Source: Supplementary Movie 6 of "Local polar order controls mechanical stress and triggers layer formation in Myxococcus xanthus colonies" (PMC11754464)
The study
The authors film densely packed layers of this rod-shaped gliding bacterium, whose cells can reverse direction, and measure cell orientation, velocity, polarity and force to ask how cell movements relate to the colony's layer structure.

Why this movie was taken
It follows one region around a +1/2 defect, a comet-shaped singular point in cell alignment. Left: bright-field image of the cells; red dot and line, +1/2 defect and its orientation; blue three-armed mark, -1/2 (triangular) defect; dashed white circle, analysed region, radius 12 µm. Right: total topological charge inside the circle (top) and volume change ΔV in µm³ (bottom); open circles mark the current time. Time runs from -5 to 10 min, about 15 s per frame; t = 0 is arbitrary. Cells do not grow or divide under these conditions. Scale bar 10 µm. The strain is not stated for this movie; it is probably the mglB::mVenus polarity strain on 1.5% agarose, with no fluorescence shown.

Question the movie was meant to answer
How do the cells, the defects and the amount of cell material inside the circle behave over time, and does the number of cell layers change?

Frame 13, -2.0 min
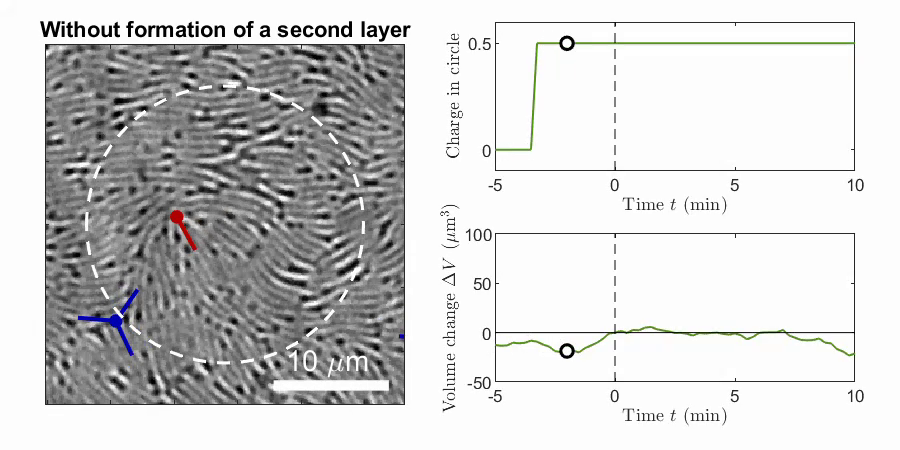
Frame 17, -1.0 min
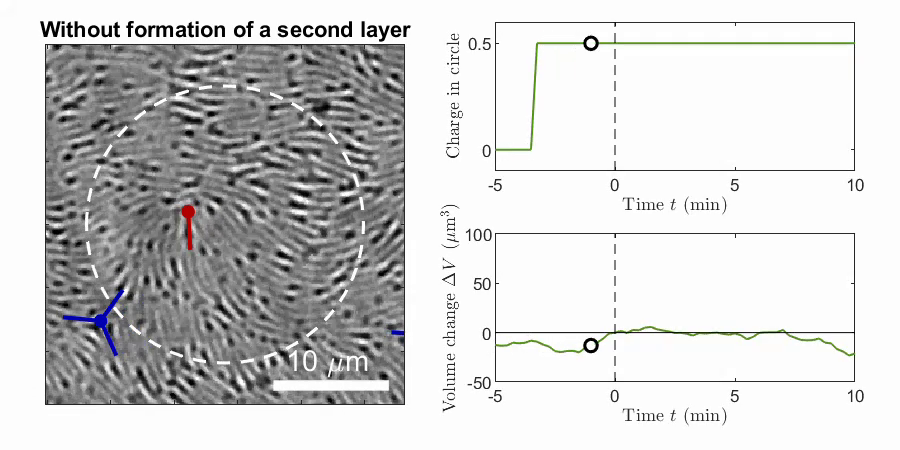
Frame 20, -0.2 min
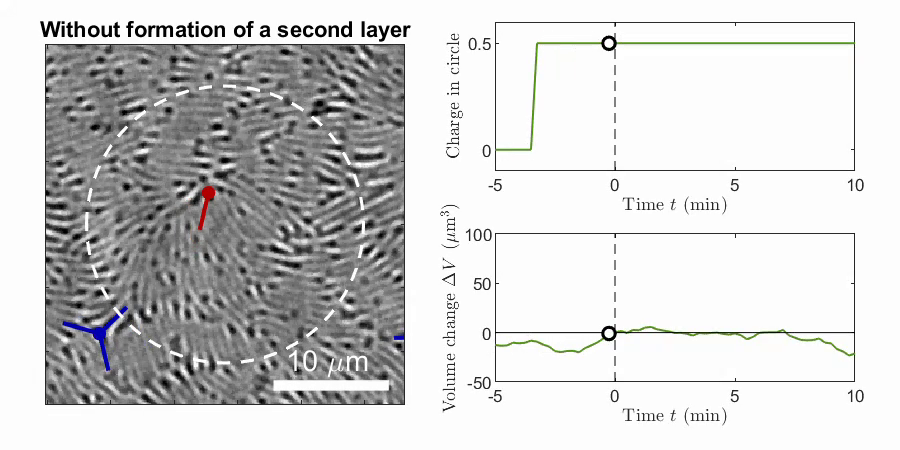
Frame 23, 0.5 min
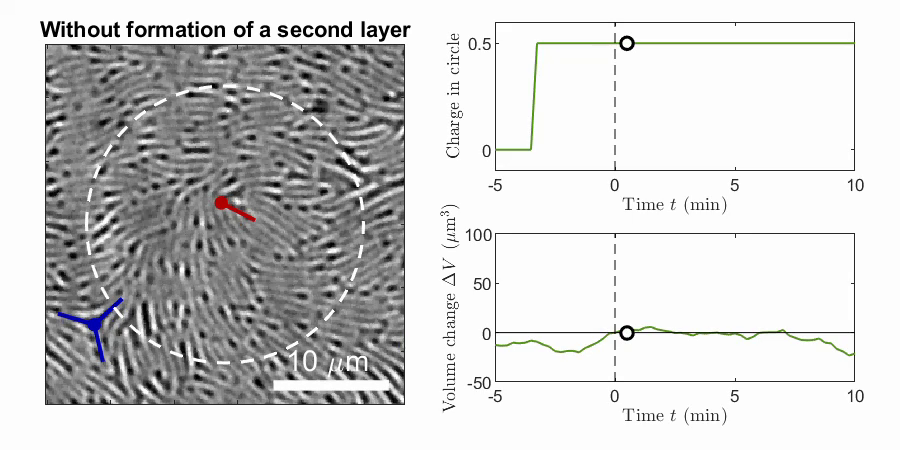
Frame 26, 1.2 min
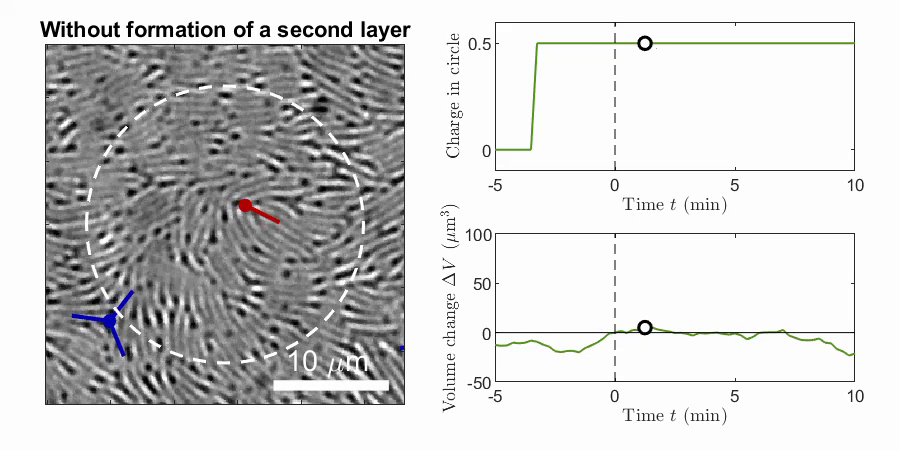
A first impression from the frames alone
A +1/2 defect held in the circle for over 13 min neither gathers cells steadily nor starts a second layer. Seen: net charge stays at +1/2 from about -3 min to 10 min. Over the same time ΔV falls to about -20, rises to about +6 and falls again to about -22 µm³, with no overlying patch. Established: earlier Myxococcus work reported cell accumulation and new layers at +1/2 defects. Inference: charge allows layer formation but does not decide it, so an unshown variable must differ between defects that build a layer and this one. The best candidate is local polar order, meaning whether neighbouring rods glide the same way or in a balanced mixture. A mixture would cancel the net flux and stress while leaving the nematic comet intact.

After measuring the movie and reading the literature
A comet defect that builds no second layer
In one film of a single layer of gliding bacteria, a comet-shaped alignment defect stayed for 15 minutes without steadily gathering cells or visibly starting a second layer, which the paper itself shows and links to the direction in which the surrounding cells are headed.

The first reader noticed that a +1/2 defect can sit in a Myxococcus monolayer without building a second layer. In this one film (1 of 1 tracked non-forming region) that is correct. The +1/2 marker is present in 61 of 61 frames, 1.6-5.9 µm from the circle centre where sampled, so it lasts the full 15 min. The charge step near -3.4 min is only the neighbouring -1/2 defect crossing the rim. ΔV wanders between about -23 and +6 µm³, while the layer-forming Movie 5 climbs from -23 to +78. No patch is visible. Texture contrast is not decisive: it drifts from 27 to 35 here and overlaps young-patch values in Movie 5.

The swings reflect net flow. My own flow measurement tracks the slope of ΔV (smoothed r = 0.70, p = 0.007) with an implied thickness of 0.51 µm; the authors report 0.46 ± 0.18 µm. In Movie 5 flow is faster, inward and longer-ranged, but the match to ΔV is looser there, drift is not separated, and its circle starts with empty gaps. With one film of each kind, the comparison shows a difference, not a cause.

Polarity as the cause is untested in this movie, because MglB is not shown. The source paper does test it. Region B, without a layer, has polarity flux fluctuating around zero; region A has a consistently inward flux from minutes before its layer; several regions separate the same way. The reader's proposed check has therefore largely been done, apart from matching for density and lifetime, which I did not find.

Two points qualify this. The movie is a later window of the region in Fig. 2b,c: its first 4.5 min overlay the end of the figure's green curve with a 10.5 min shift (r = 1.00, residual 0.4 µm³), giving about 25.5 min without a reported layer. And the paper's variable is signed polarity flux, not a balanced mixture. Non-forming regions average slightly outward, 87% of usable neighbour pairs here moved the same way, and polarity does not follow ΔV minute by minute in the overlap. Simple cancellation is therefore not established.

The observation is confirmed. The interpretation names the paper's variable but is loose on mechanism. Both are in the source paper. Density, waiting time and the nearby -1/2 defect remain open as contributors. Interest is low.

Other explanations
1. Starting density or free space. Movie 5 begins with bare gaps inside its circle, so part of its early ΔV rise is gap filling and the two examples are not density-matched. Against it as sole cause: ΔV keeps rising after the gaps close. No density or lifetime matching found in the passages read; test not runnable here. About 25% as a contributor, 10% as main cause.
2. Outflow from the -1/2 defect just outside the rim (0.5-2.3 µm). Against: in Movie 5 a -1/2 defect is also near the rim at onset. About 10% as a contributor.
3. Waiting time: nucleation is 'rare, sudden, and stochastic'. Not excluded; compatible with the favoured account.
4. Integration noise in a flux-derived ΔV. Disfavoured by the flow match, although both use the same bright-field images, so this is not a measurement of height.

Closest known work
PMC11754464 (source; opened) is the nearest: same observation, same region, same variable. The check the reader proposes (MglB polarity around several +1/2 defects with and without layers) is Fig. 2d,e. Left over as new: nothing biological, only the 10.5 min offset between movie and figure.
PMC11135144 (opened): swarming bacteria with only about 10% compression near defects, unlike systems that accumulate at +1/2; different organism and motility.
Copenhagen et al. 2021, Nature Physics (reference 14; not opened): +1/2 defects promote layers on average; known only through its citation.
PMC10418523 (preprint; not available). PMC12423650 (abstract only): self-propulsion added to active nematics.

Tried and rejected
Rejected: frame repeats and drift; the charge step as arrival of the +1/2 defect; movie and Fig. 2c as different regions; ΔV swings as plotting noise.
Weak or adverse: texture contrast does not separate the movies cleanly; the strip test has few usable pairs. In Movie 5 the flow match is looser: smoothed r = 0.71 (p = 0.02) falls to 0.52 after drift subtraction, the slope is 0.38 µm, and inflow and dΔV/dt peak at different times. Movie 5 also has collective motion or drift (median shift 2.5 px per frame), which I could not separate, and 9 frames without a detected +1/2 marker.

